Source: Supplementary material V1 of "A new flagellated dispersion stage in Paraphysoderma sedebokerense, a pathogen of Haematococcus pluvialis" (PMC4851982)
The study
The authors grow this blastocladialean fungus (strain PS1, isolated from outdoor algal cultures in Portugal) on a clonal Haematococcus host in liquid medium. They repeatedly observe infected cultures under the microscope to describe the life stages by which the pathogen spreads, and to revise its life cycle.

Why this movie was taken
To follow the small dispersal cells of the pathogen live on a slide. Infected culture was concentrated by centrifugation, resuspended in a small volume of culture medium and mounted. Imaging is by differential interference contrast in a single panel; the paper describes no stain for this movie, so colours are not markers. The 28 frames cover about 10 min (the exact interval is not stated; played at 2 frames per second). No clock is visible in the frames supplied; a 10 µm scale bar is printed in the first frame. The paper does not identify the other objects and particles in the field.

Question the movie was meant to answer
What shape do the pathogen's dispersal cells have, how do they move, and does either change during observation?

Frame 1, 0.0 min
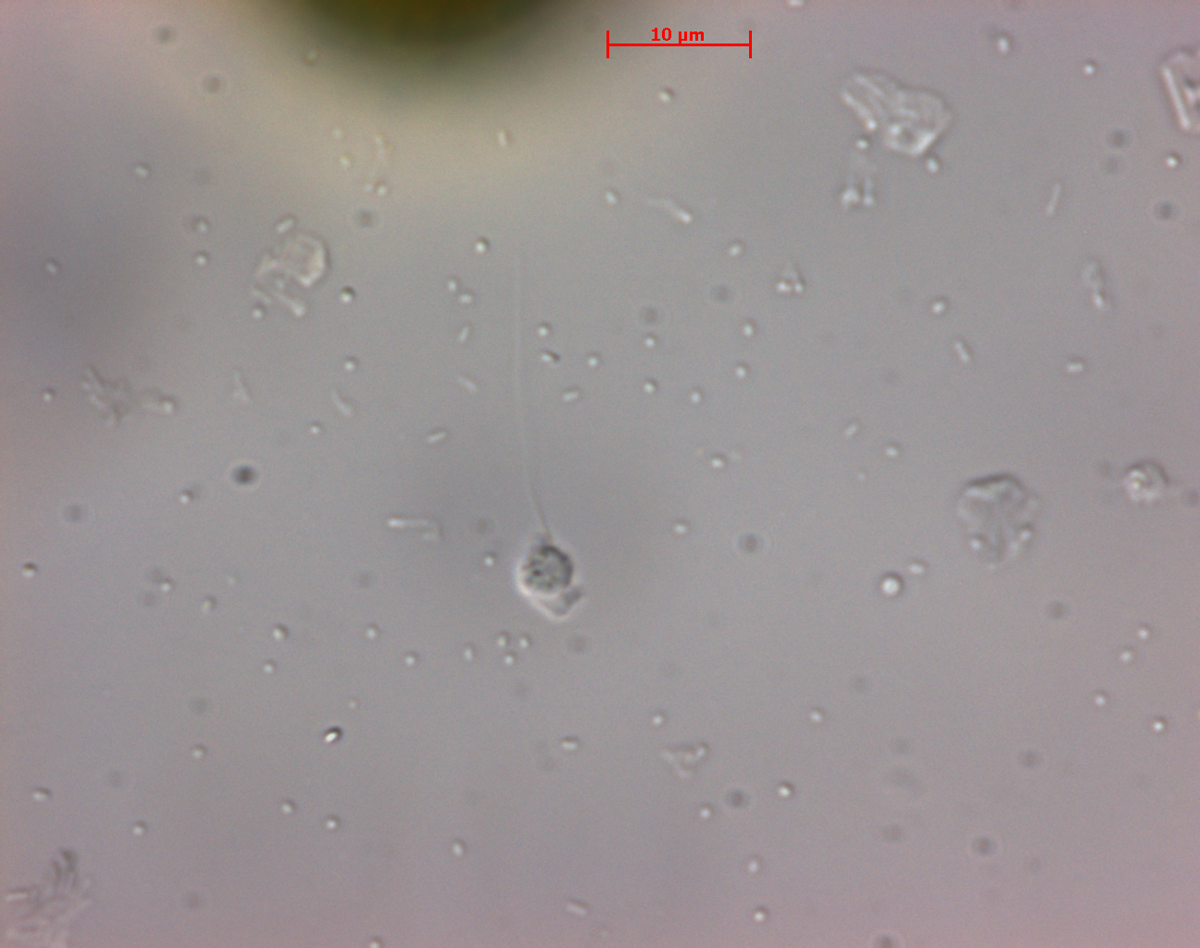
The system is a dispersal cell of *Paraphysoderma sedebokerense*, the wall-less stage that must leave a spent host and find a new *Haematococcus* cell before its reserves run out. In related blastocladialean fungi, such zoospores swim with a single posterior flagellum, whose beating microtubule axoneme pushes the body forward. Many can also crawl, with actin polymerization driving out pseudopodia, and they normally lose the flagellum before encysting on a host and building a wall. The movie asks which shape and which mode of movement this cell uses, and whether it switches between them.

At the start, the cell carries both kinds of machinery. One thin flagellum, roughly 20 µm long, trails from a rounded body about 4 µm across, and its gentle, sharply resolved curve suggests it is not beating fast. The body is packed with granules, probably lipid and other reserves. At the opposite end, the cell extends a clear, granule-free lobe with a small side projection. This looks like a pseudopod, since actin-rich cortex typically excludes organelles, so the cell may already be partly amoeboid. A single frame cannot show whether it is crawling. The large, out-of-focus green body at the field's edge is probably an algal host, and the scattered small rods and dots may be bacteria or debris.

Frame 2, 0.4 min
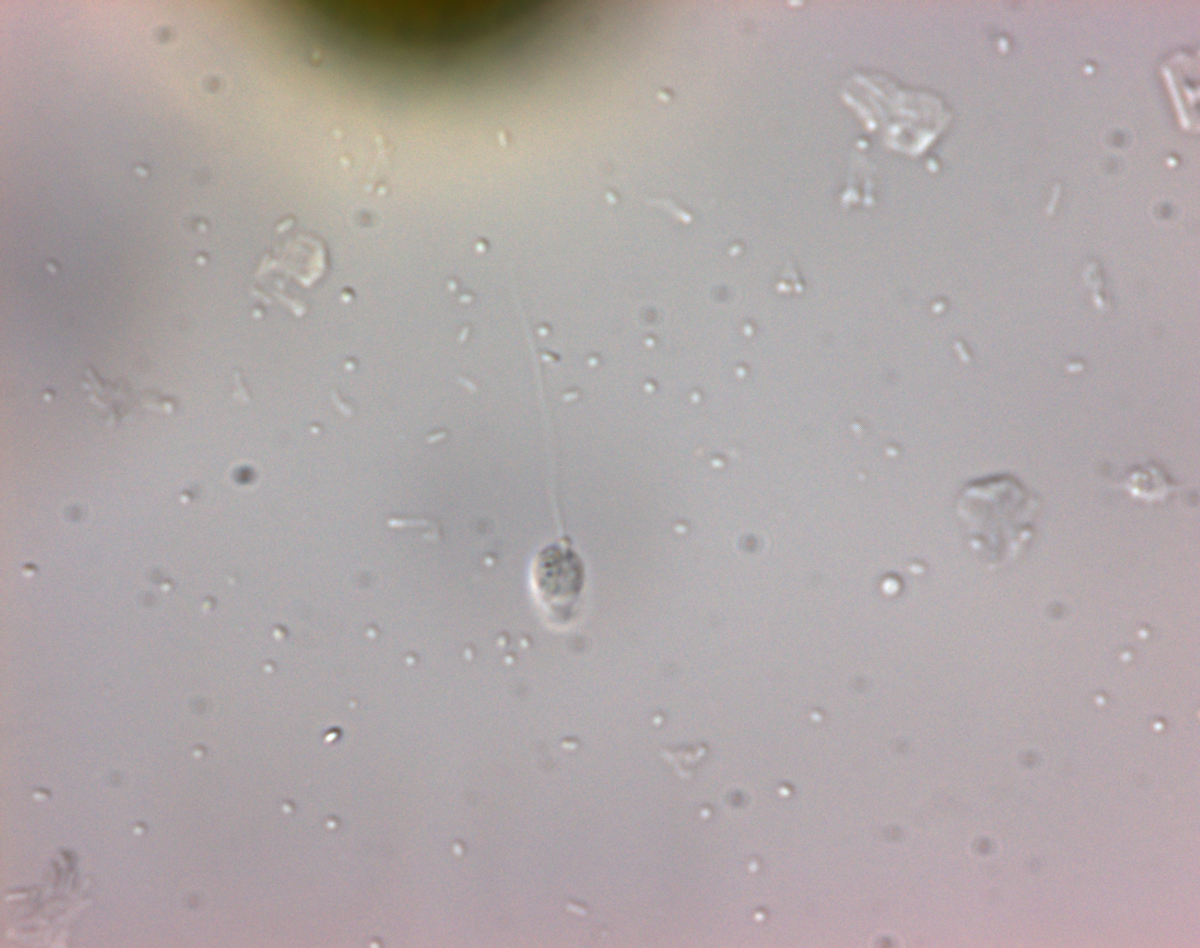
The cell is reshaping rather than swimming: it has remodelled its front, and its body and flagellar insertion have both shifted about 1 µm sideways while neighbouring particles stayed in place, so this is not drift. The shift is toward the flank that bore the angular projection, not along the line of the flagellum, so one such step does not yet show directed crawling. The projection is gone, and the clear lobe is now a smooth, rounded cap in line with the flagellum, making the cell more egg-shaped, about 6 µm long. Such reshaping in under half a minute requires a soft, wall-less surface. It probably reflects actin disassembling in the side projection and assembling across the front, with cortical contraction squeezing the granular cytoplasm into an oval. This strengthens the pseudopod reading.

The flagellum is still attached and has swung into a new, gently curved line behind the displaced body. It remains sharp enough to trace, so it is probably following the body rather than driving it. A small knob now sits at its base, perhaps a tail-like bulge of cytoplasm or a vesicle; one frame cannot tell whether it relates to flagellar loss.

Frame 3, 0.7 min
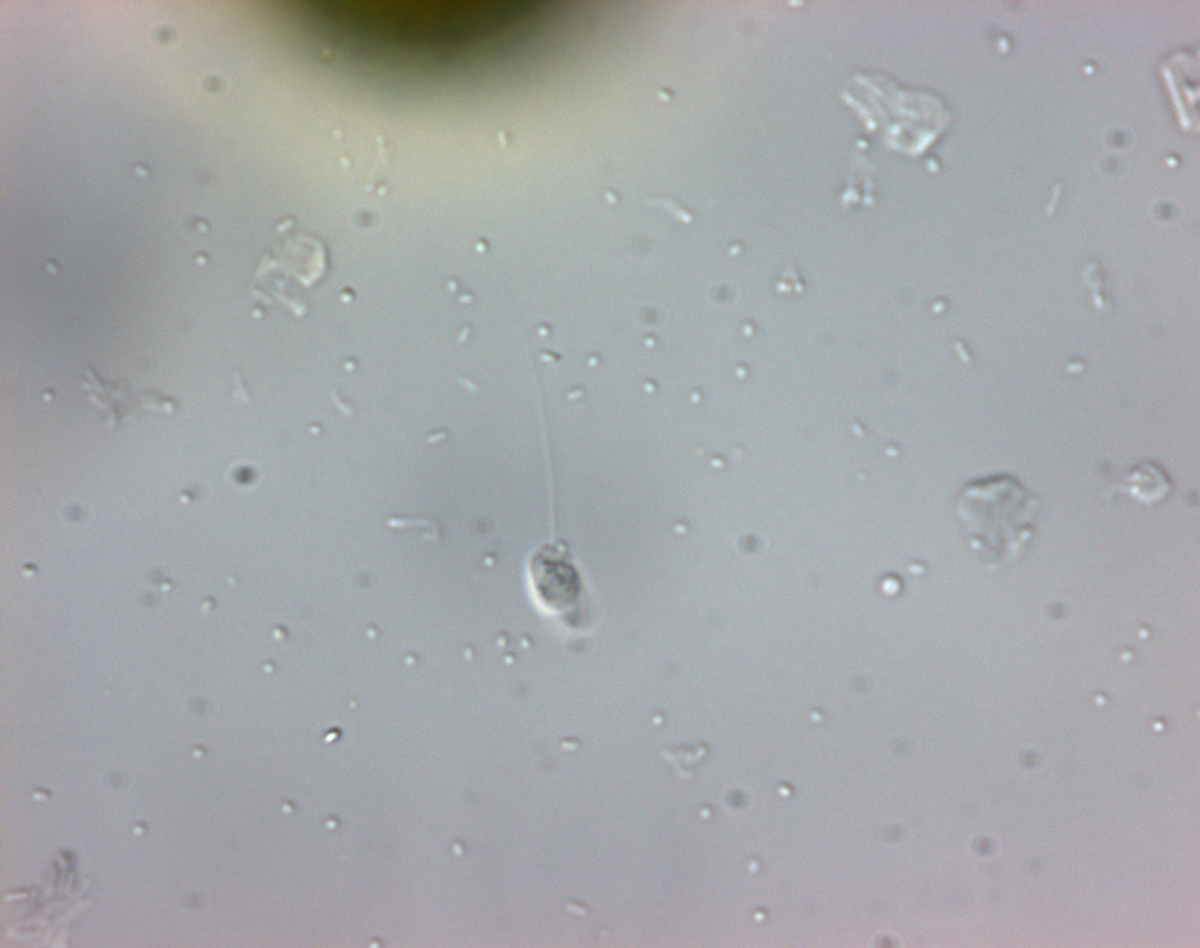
The cell is steering its front more than advancing. The clear lobe has swung to one side, so the cell's long axis now tilts away from the line of the flagellum, and a thin granule-free veil runs along that flank. The rear has barely moved relative to the still particles, so this step is mostly reshaping and reorientation in place. Actin assembly has probably shifted to one side of the front while the opposite side retracts. The granules have also rearranged, which suggests that the cytoplasm is shifting with the changing cortex.

The flagellum stays attached and traces a straighter line, again without visible beating waves, so it does not appear to be driving the turn. Its far end is harder to see, probably because it left the focal plane; shortening cannot be confirmed. The flagellum now clearly enters beside the small knob, so the knob is more likely a separate bulge of the rear surface than part of the flagellar base.

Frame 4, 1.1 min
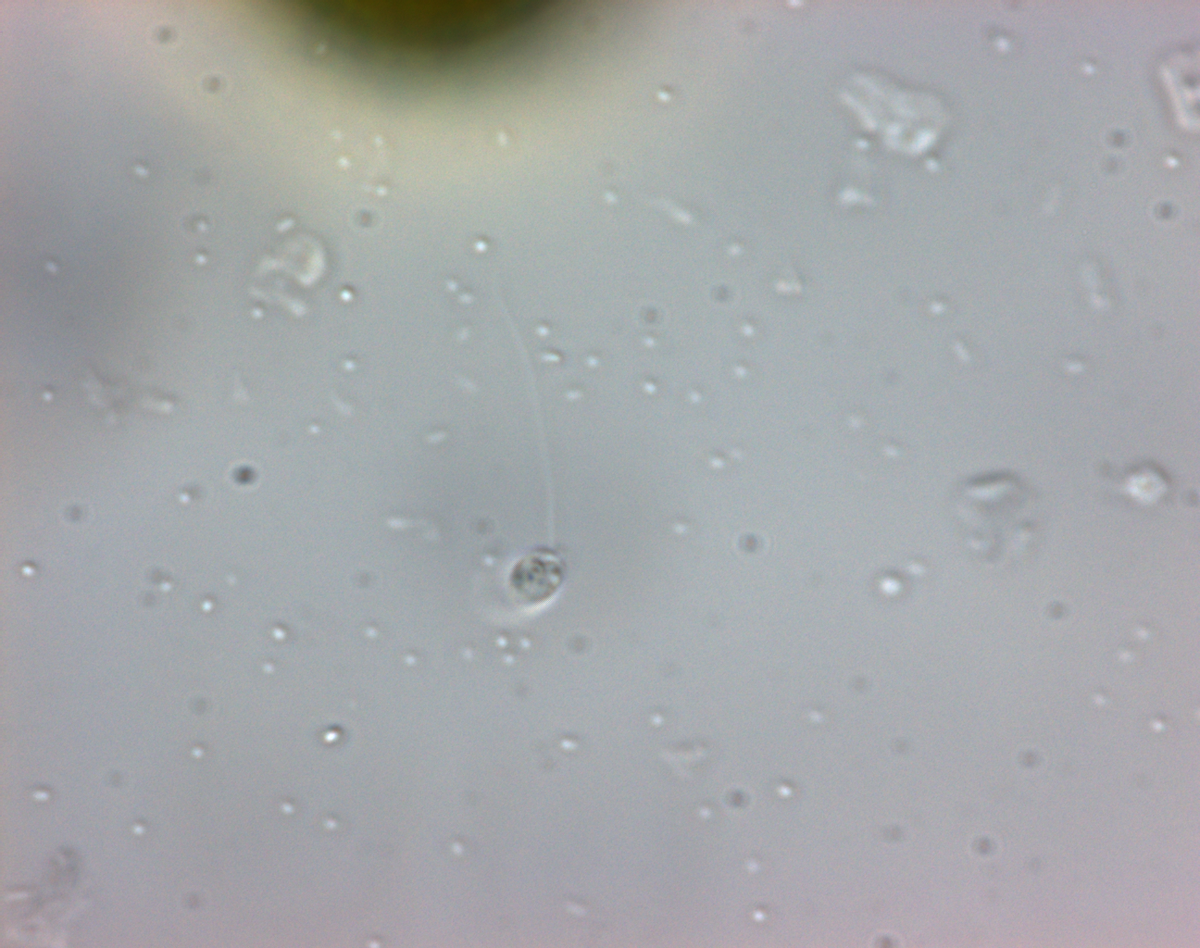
The cell has reversed its steering. The narrow lobe on one flank is gone, and a broad, thin, granule-free sheet now spreads from the opposite flank. The granular body has shifted about 1-1.5 µm toward that side, while the flagellum's insertion stays almost in place, so the cell has pivoted about its rear. Probably the old pseudopod's actin network was dismantled as a new one assembled across the cell, with the cytoplasm following. Such alternating fronts are common in amoeboid cells searching without a strong directional cue, but two turns cannot show whether this cell is following one.

The focal plane has also moved, so the granules' sharper, more separate appearance need not mean they changed. The rear knob is no longer distinct; it may have been reabsorbed or left focus. The flagellum can again be followed for roughly 20 µm, with its far part gently bent, which supports the earlier view that it had left focus rather than shortened. It still shows no beating waves.

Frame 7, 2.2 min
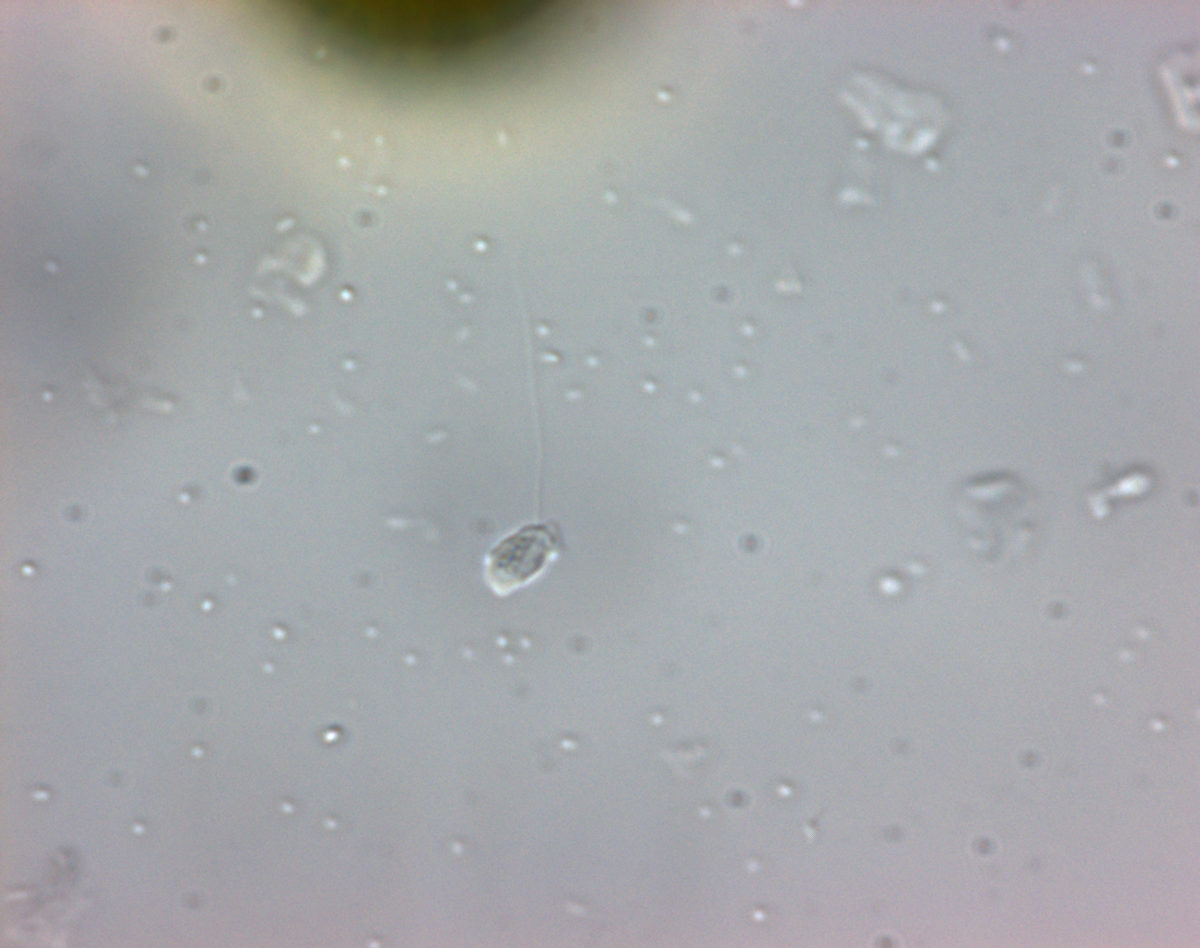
The cell goes through a full round of retraction and re-extension. It first pulls its broad sheet in and becomes a nearly round, compact body about 4 µm across by 1.5 min. By 1.9 min it has stretched into an oblong 6-7 µm long, with a clear, granule-free cap on the same side as before. Contraction of the actomyosin cortex, then renewed actin assembly at the front, would probably explain this, although part of the sheet may simply have left focus.

The cell then holds this form but shifts about 1 µm toward its flagellar end. A thin, clear fold now projects there beside the flagellum's insertion, perhaps a second pseudopod or cortex crumpled by contraction. Displacement toward the flagellum means the clear cap does not always lead. The flagellum remains attached, long and without visible waves, so amoeboid change has not required its loss.

About 40 µm away, a second body of similar size also changes form, from rounded to a waisted dumbbell by 2.2 min, while the particles around it stay put. It shows no flagellum and is probably another wall-less amoeboid cell, though its identity is not established.

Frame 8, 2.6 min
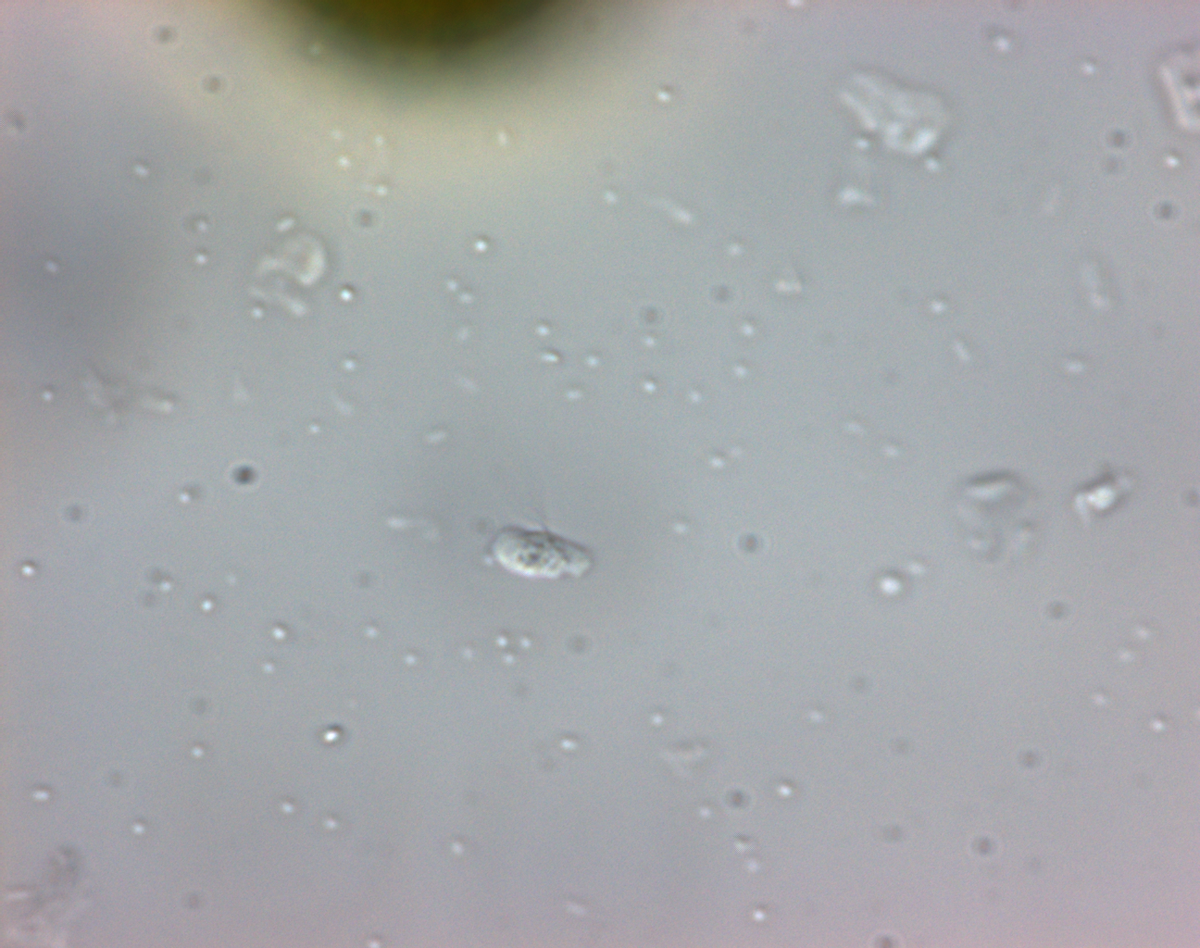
The cell has switched its leading side. It has withdrawn the clear cap that led before and pushed a thin, granule-free lobe out of the opposite end, where the fold lay beside the flagellum. That supports reading the fold as an early pseudopod rather than crumpled cortex. The body is now a slender oblong about 7 µm long and 3-4 µm wide, shifted 1-2 µm toward the new lobe while nearby particles stayed put. Probably actin assembly at the new front and contraction at the old one drew the granular cytoplasm across. A bright dot just outside the abandoned end has not moved, so it may be a particle the cell has pulled away from.

The flagellum has changed abruptly too: only faint, fan-like lines remain near its insertion, and a dark line crosses the body from there. It may be beating and blurred, tilted out of focus, folded against the cell, or being withdrawn. This frame cannot separate these, so loss is not established.

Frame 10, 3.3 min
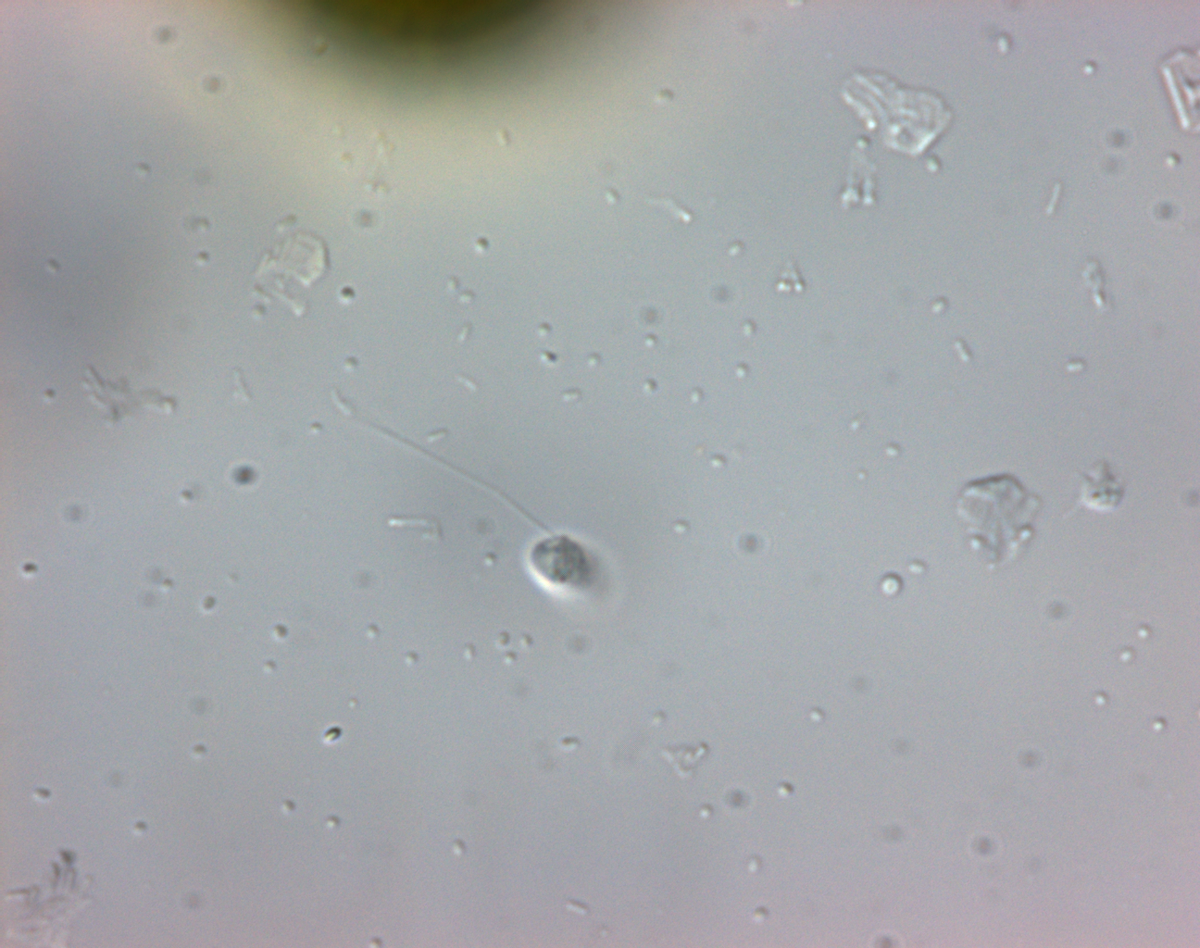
The cell has pulled up its rear behind the lobe it made earlier, and it is polarized again with the flagellum trailing. By 3.0 min the body had swung its long axis into line with the flagellum, with a clear, granule-free cap at the opposite end. The abandoned edge has moved about 2.5 µm from the dot beside it, which stayed put and so is an independent particle, as suspected. The front advanced less, about 1.5-2 µm by 3.0 min, so this step combines a swing and a modest advance with stronger rear retraction, probably actomyosin contraction drawing granular cytoplasm forward.

By 3.3 min the granular part is a compact oval about 4 µm across. Only a hazy margin lies ahead of it; because focus also shifted, this could be a blurred cap or an optical halo, and withdrawal of the cap is uncertain.

The flagellum is again attached and traceable for about 17 µm, which makes the loss or lasting withdrawal I considered untenable. It now points some 60° away from its line at 2.2 min. At 2.6 min it was probably tilted out of focus, folded or briefly beating, and a short bout of beating could have helped turn the cell. It straightens slightly without visible waves, consistent with passive trailing now.

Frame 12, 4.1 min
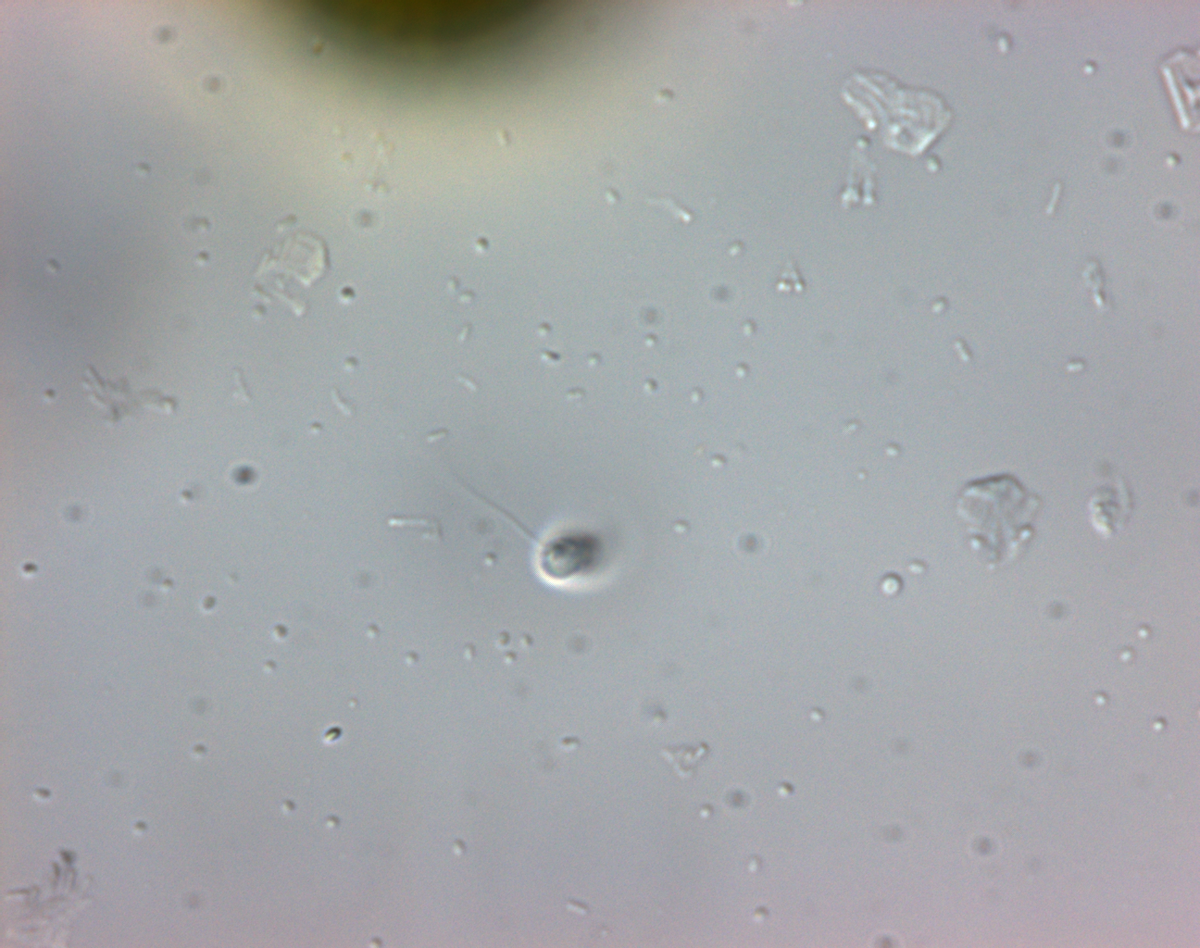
The cell repolarizes again, rounding up first and then stretching in a new direction. By 3.7 min its granular body is nearly round, about 4 µm across. By 4.1 min it is an oblong roughly 5 µm long, with its long axis turned away from the flagellum's line. The flagellar end has shifted just under 1 µm forward while nearby particles stayed put, so the cell changes shape more than it travels. Cortical contraction followed by local relaxation or new actin assembly would probably explain this.

The leading end is now blurred while the flagellar end and surrounding particles remain sharp. The cell is therefore probably tilting its front out of the focal plane, so a clear pseudopod there can be neither confirmed nor excluded.

The flagellum stays attached. It swings as a nearly straight line, then bends gently and fades after about 10-12 µm, compared with about 18 µm at 3.7 min. Because it fades gradually, tilting is likelier than shortening, and no beating waves are seen.

